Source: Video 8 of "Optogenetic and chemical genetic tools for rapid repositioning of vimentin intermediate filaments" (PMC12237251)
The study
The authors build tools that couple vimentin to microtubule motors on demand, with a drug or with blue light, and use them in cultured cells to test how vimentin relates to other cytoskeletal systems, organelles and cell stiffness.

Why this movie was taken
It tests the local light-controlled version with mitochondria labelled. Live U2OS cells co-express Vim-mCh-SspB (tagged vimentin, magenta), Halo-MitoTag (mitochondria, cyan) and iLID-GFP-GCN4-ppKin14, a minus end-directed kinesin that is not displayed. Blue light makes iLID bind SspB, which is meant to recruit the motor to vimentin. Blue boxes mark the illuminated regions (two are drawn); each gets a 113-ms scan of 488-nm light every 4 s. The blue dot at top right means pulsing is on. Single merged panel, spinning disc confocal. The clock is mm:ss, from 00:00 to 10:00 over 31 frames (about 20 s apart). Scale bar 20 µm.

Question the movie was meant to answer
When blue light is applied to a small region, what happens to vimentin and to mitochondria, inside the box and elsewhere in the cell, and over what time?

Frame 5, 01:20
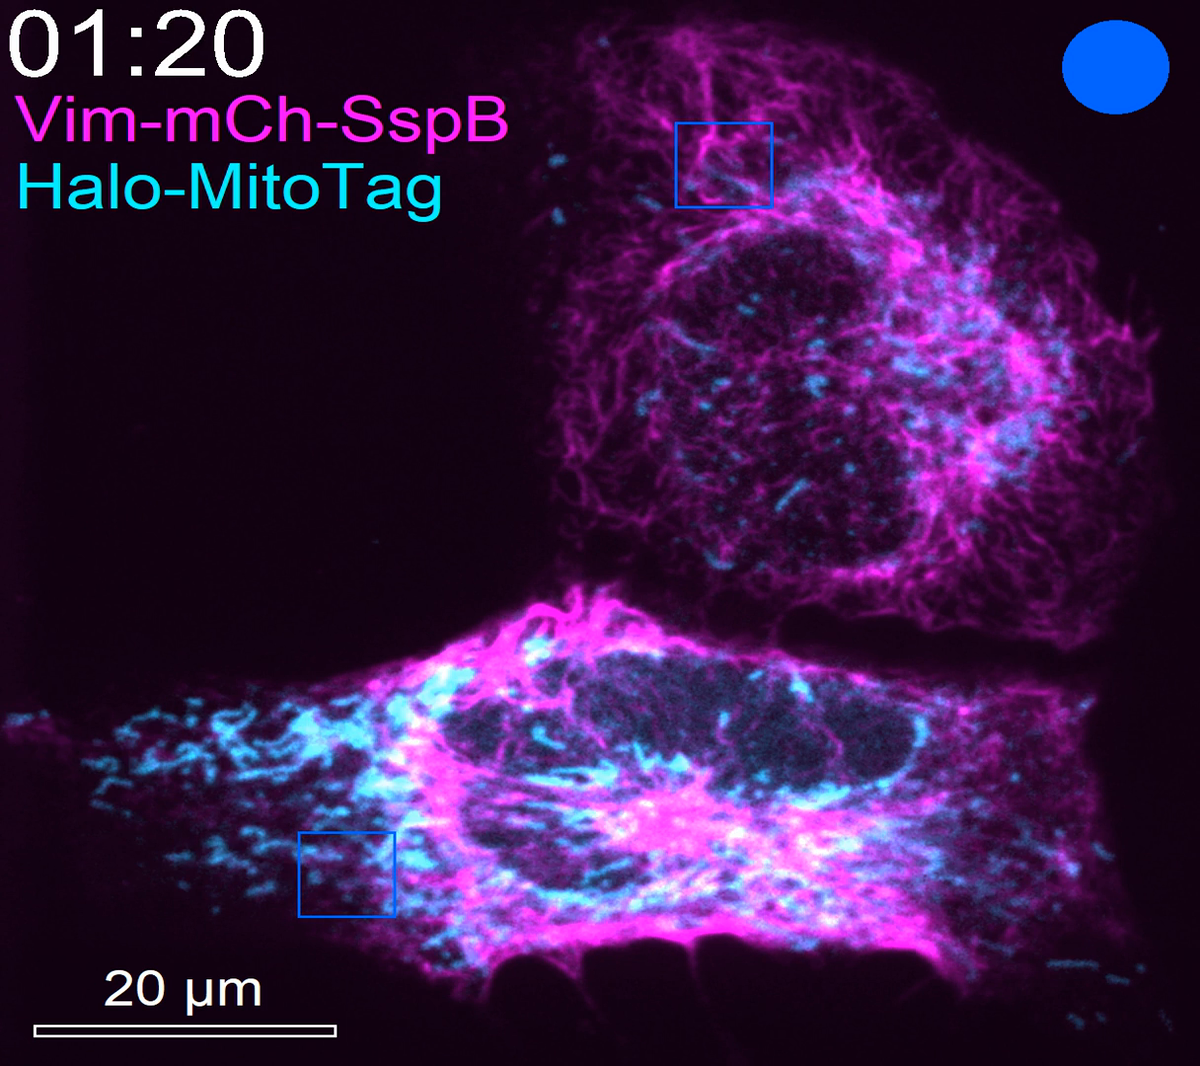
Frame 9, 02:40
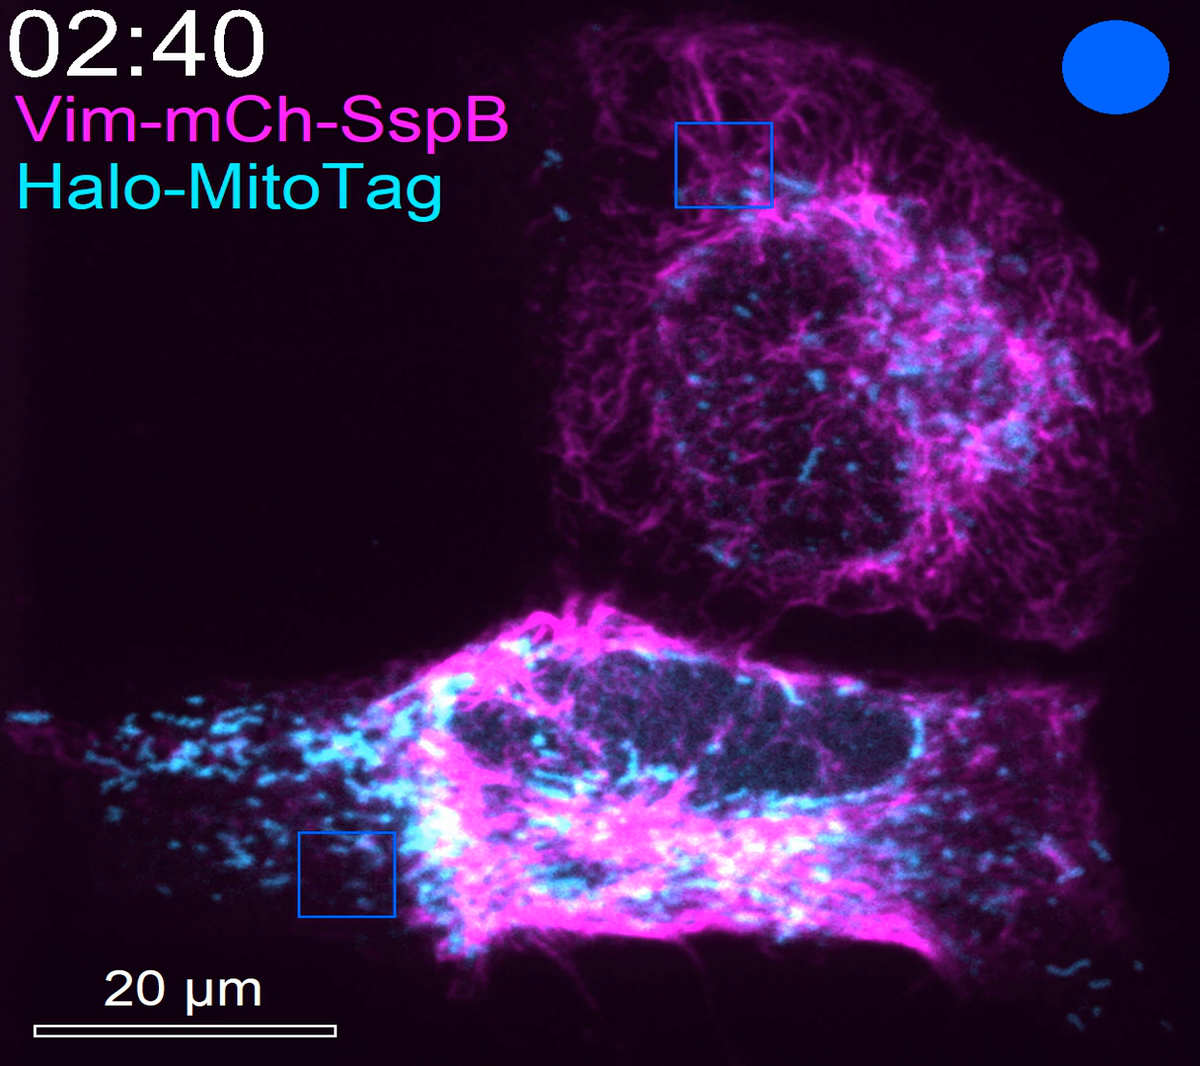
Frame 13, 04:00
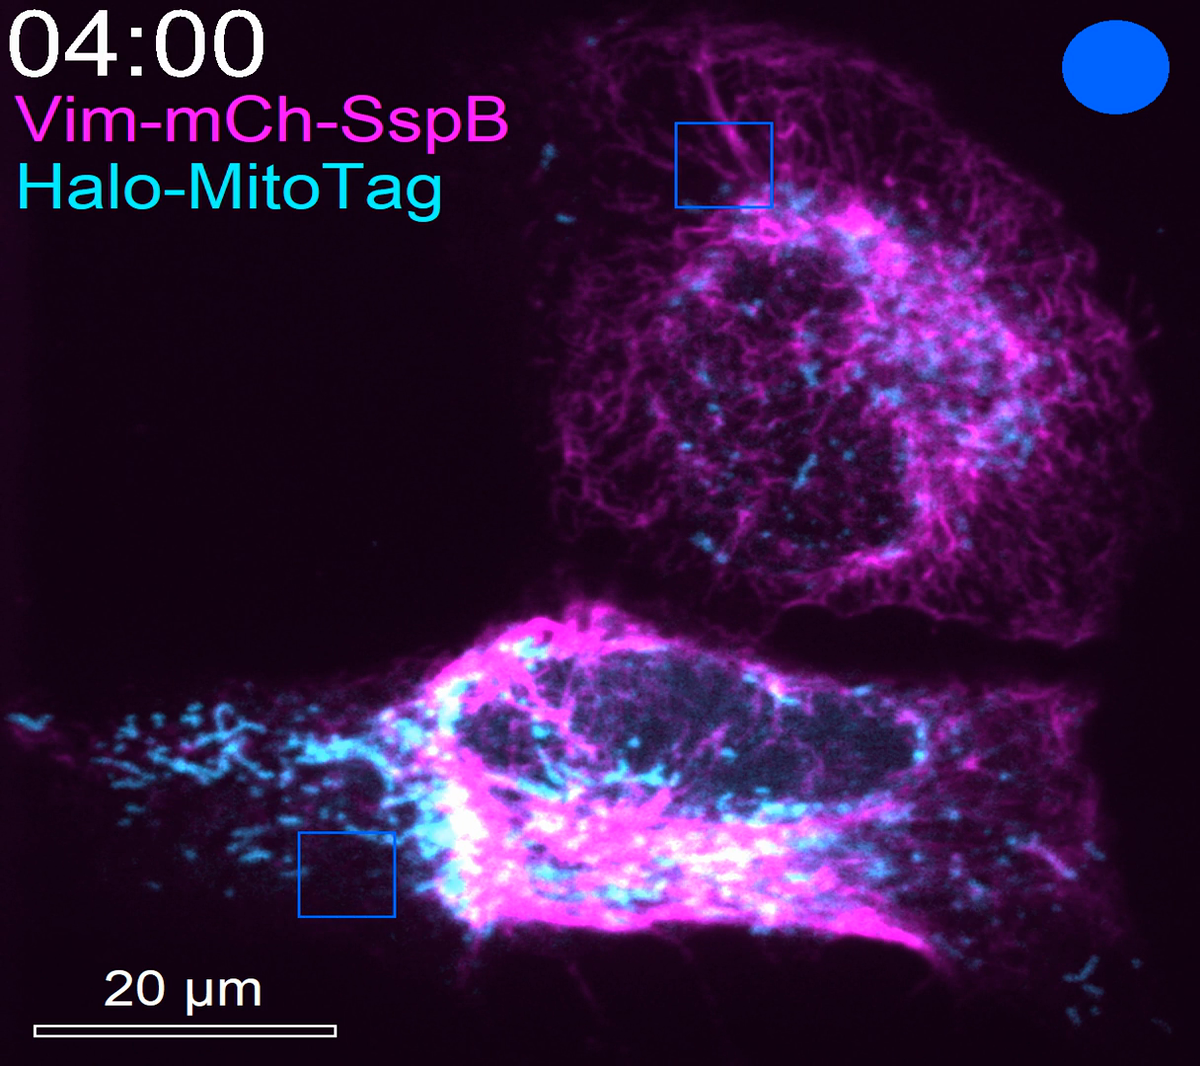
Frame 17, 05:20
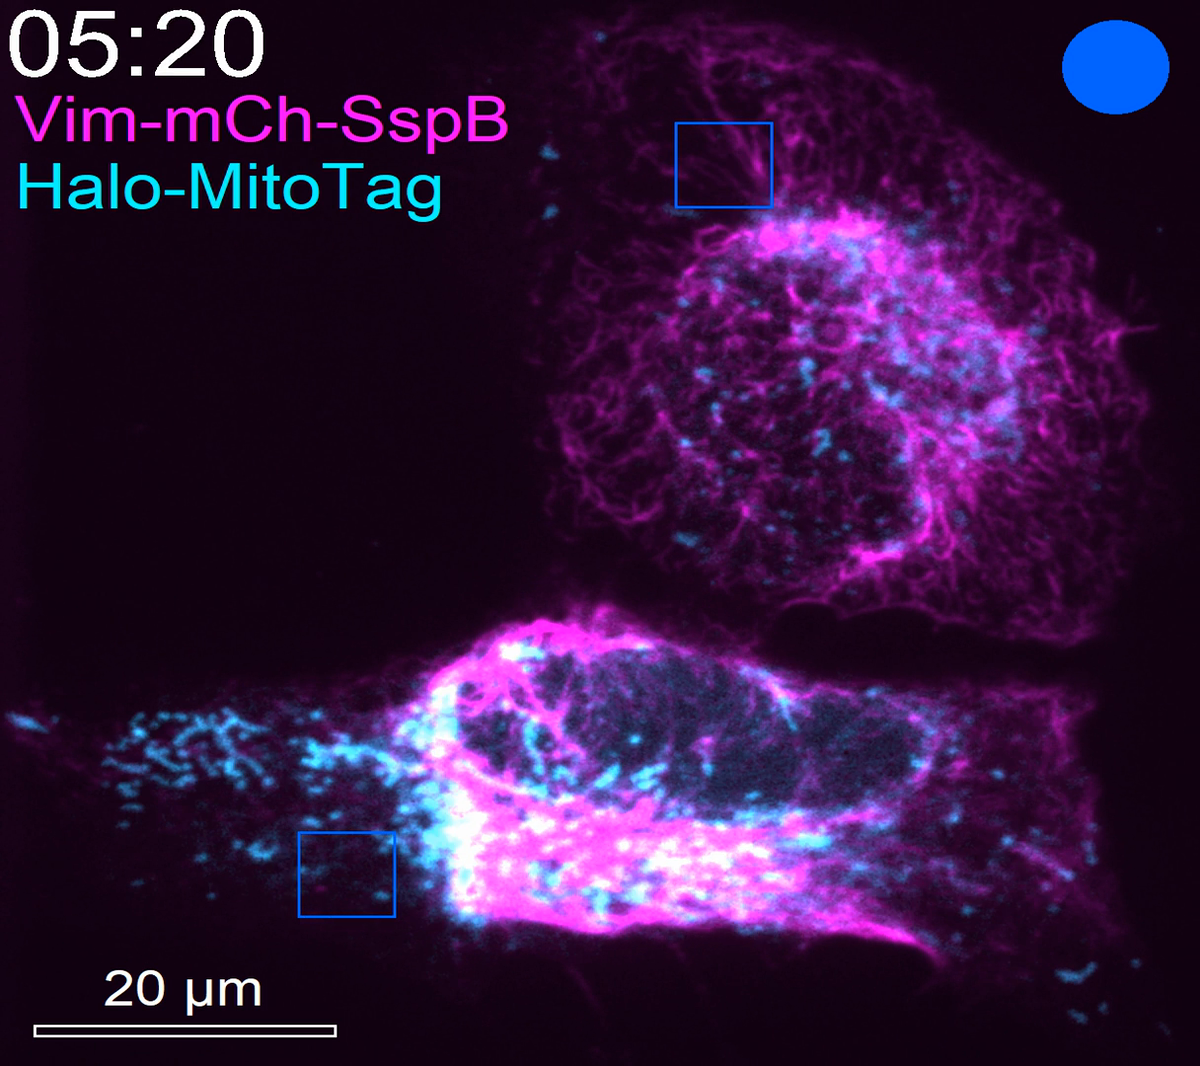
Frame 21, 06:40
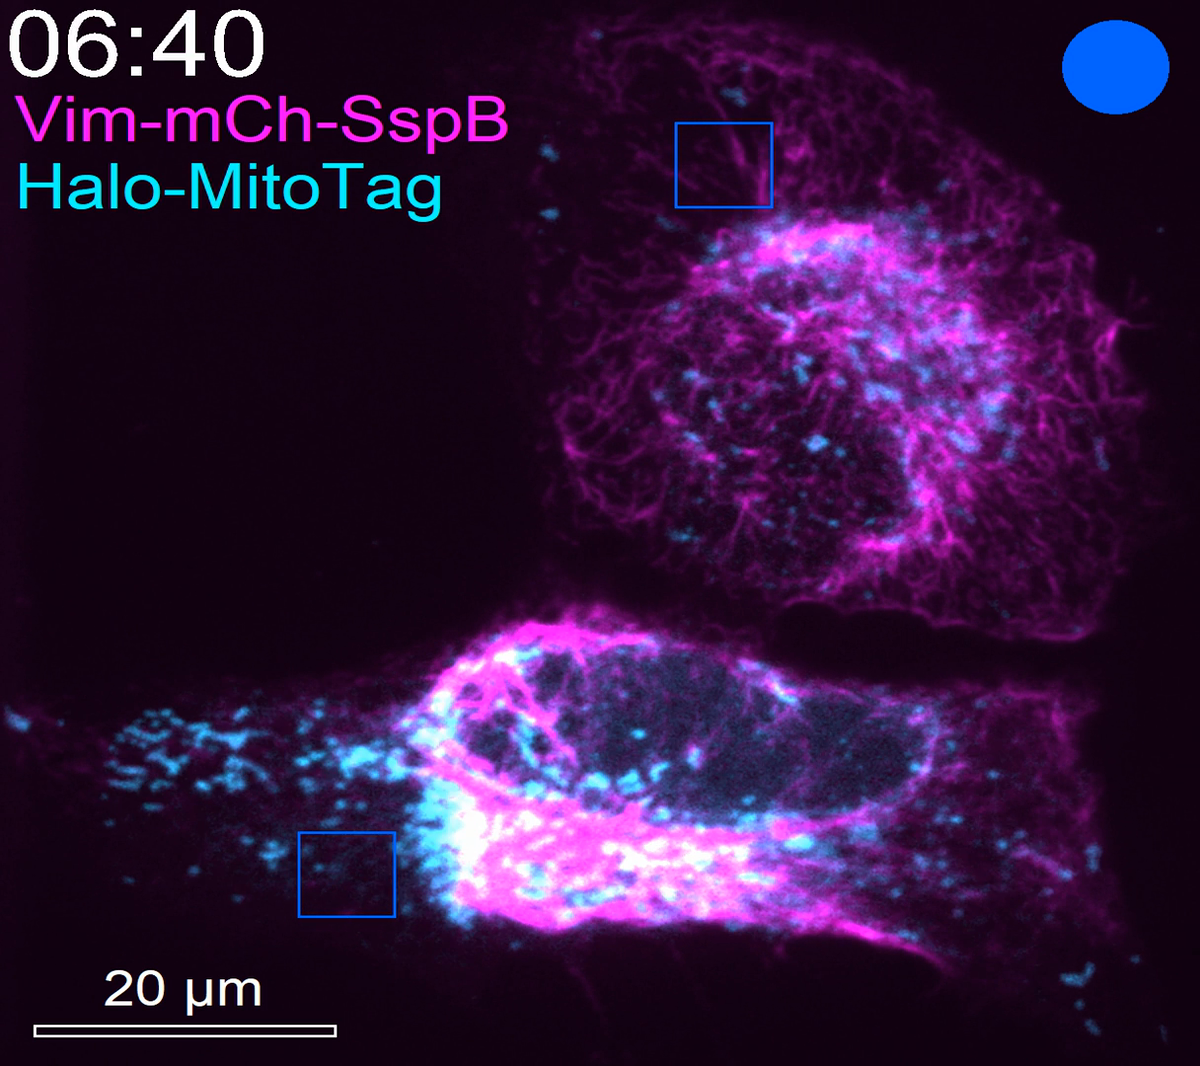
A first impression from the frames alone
The unlit juxtanuclear vimentin mass travels toward the illuminated side, possibly carrying the minus-end focus with it. Seen: the dense mass slides several micrometres toward the front beside the box and fills the zone between them, starting as the box begins to clear. Established: ppKin14 walks to microtubule minus ends, which often lie near the cell centre, so boxed filaments would be expected to move to the mass, not the mass to the box. Inference: the mass may hold the centrosome or Golgi and be pulled by a reaction force through connected filaments, may be dragged by tension alone, or may carry activated motor that spread from the box. If the microtubule organising centre moves, local vimentin pulling can reposition the cell's polarity centre, which the background does not mention.

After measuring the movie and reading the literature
Distant vimentin slides toward the lit box
In one cell, when light was meant to couple motors to vimentin in a small box at one side, the dense vimentin mass beyond the box slid about 8 micrometres toward that side together with mitochondria, starting about when the box began to clear, but whether the cell's microtubule centre moved too cannot be seen.

What cannot be tested comes first: no microtubules, centrosome, Golgi or motor are displayed, and no dark or motor-dead movie exists. So the reader's interpretation, that the minus-end focus moved, stays open.

The observation is right for one cell. A small lit box at the left margin is meant to attach minus-end motors to nearby vimentin. The box clears, but a larger movement is on its far side. The dense star-shaped mass below the nucleus, about 19 um from the box, travels toward it by 7.6 um by peak position and optical flow and 9.0 um by patch tracking. The network behind follows by 7-9 um, fading at the far edge. The front beside the box moves the opposite way by 3-4 um. Vimentin thus converges from both sides on a zone 6-8 um inside the box edge, and mitochondria move with it.

Timing is informative. Almost nothing moves in the first minute, although the pulsing mark is on; then front, mass and far side start between 1:00 and 1:20, while the neighbouring cell barely changes. That excludes drift. Motion appears across roughly 40 um within one frame interval. A connected network would do this; fast spread of activated motor or stray light could too. The gap moves more slowly than the mass, so it is compressed, which argues against a plain tow line (inference). A dark oval, apparently a nuclear lobe, vanishes as the gap fills, so part of the brightening may be vimentin passing the lobe.

Counts limit the claim. A compact mass translates in 1 of 4 locally lit cells. Two others (v6, v7) converge with far-side vimentin moving toward the box side, but compact in place or build a new focus. The upper cell, lit at the same time, drifts only about 1.4 um. None of the three shows a matching abrupt start. Whole-cell-light movies show central collapse by eye.

The paper pictures this slide, in the same cell, in Fig 9A, without describing it. For another cell it says that local light does not affect vimentin elsewhere (Fig 2J,K). Video 8 is an exception, useful to anyone who wants a strictly local tool. Four searches gave no report of vimentin-anchored motors moving an organising centre, but only the source paper was opened.

Conclusion: a real, pictured, undescribed long-range response in one cell, most likely ordinary network contraction; organising-centre movement about 15%. Decisive test: label centrosome and microtubules, show the motor at 1-2 s intervals with a dark control, and cut vimentin between box and mass.

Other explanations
Percentages are exclusive main causes, together with the 60% above.
1. The minus-end focus itself moves (the reader's idea): motors on filaments held at the front reel the centrosome toward them. For: the mass is aster-like and sits in a nuclear concavity, as a centrosome often does; it moves more (7.6-9 um) than the front (3-4 um). Against: no centrosome, Golgi or microtubule label; no compact mass translates in v6, v7 or clearly in the upper cell; the sink may be where minus ends already lay. Fig 3 finds no major microtubule change, but in fixed cells after 1 h of whole-cell clustering, so it does not test this. About 15%.
2. Nuclear lobe or focal-plane change. A dark oval in both channels at about x 440-640, y 780-900, apparently a nuclear lobe, disappears by f9-f13 as the gap fills. It may contribute to the brightening; it cannot explain coherent far-side flow. About 10% as main cause.
3. Cell contraction unrelated to the motor or light: lower-edge arcs retract. Against: start coincides with box clearing. No dark control to exclude it. About 12%.
4. Drift, focus jump or display effect: rejected by opposite motions within the cell and the quiet upper cell. Under 3%.
A sub-version of the best explanation, not a separate rival: minus ends already lay at the final sink and the mass was carried there.

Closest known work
Opened: PMC12237251 (source), the nearest known and the only paper opened. Same construct and same cell; pictures the slide in Fig 9A, reports mitochondria moving with vimentin, and clustering at the MTOC. What is left as new: the measured two-sided convergence, its abrupt cell-wide start, and that it is an exception to the stated local action.
Abstracts or openings only, not opened: PMC7759381, asters, organelles and keratin co-move under dynein and actomyosin force in frog egg extract (no motor-coupled vimentin or local light). PMC7031414, review in which motors dragging cargo can pull microtubules (mechanism of rival 1). PMC6261991, T-cell MTOC repositioning involving dynein (different anchor). PMC11285968, vimentin loss alters centrosome function and polarity (chronic loss, no acute pulling). PMC12127793, lateral constraint of perinuclear and peripheral vimentin (no directed pulling). Searches: checks.

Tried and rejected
Tests the organising-centre claim needs and that could not be run: centrosome or microtubule tracking (no channel), dark and motor-dead controls (no movie), laser cut. Drift/focus jump: rejected. Simple tow through stretched filaments: disfavoured, the gap is slower than the mass. Outward-travelling activation wave: none resolved at 20 s. 'A mass slides in every local-light cell': came out against, 1 of 4. A common onset: came out against; upper cell, v6 and v7 show no matching step. A first flow run on v6/v7 returned no output and was replaced by a check.

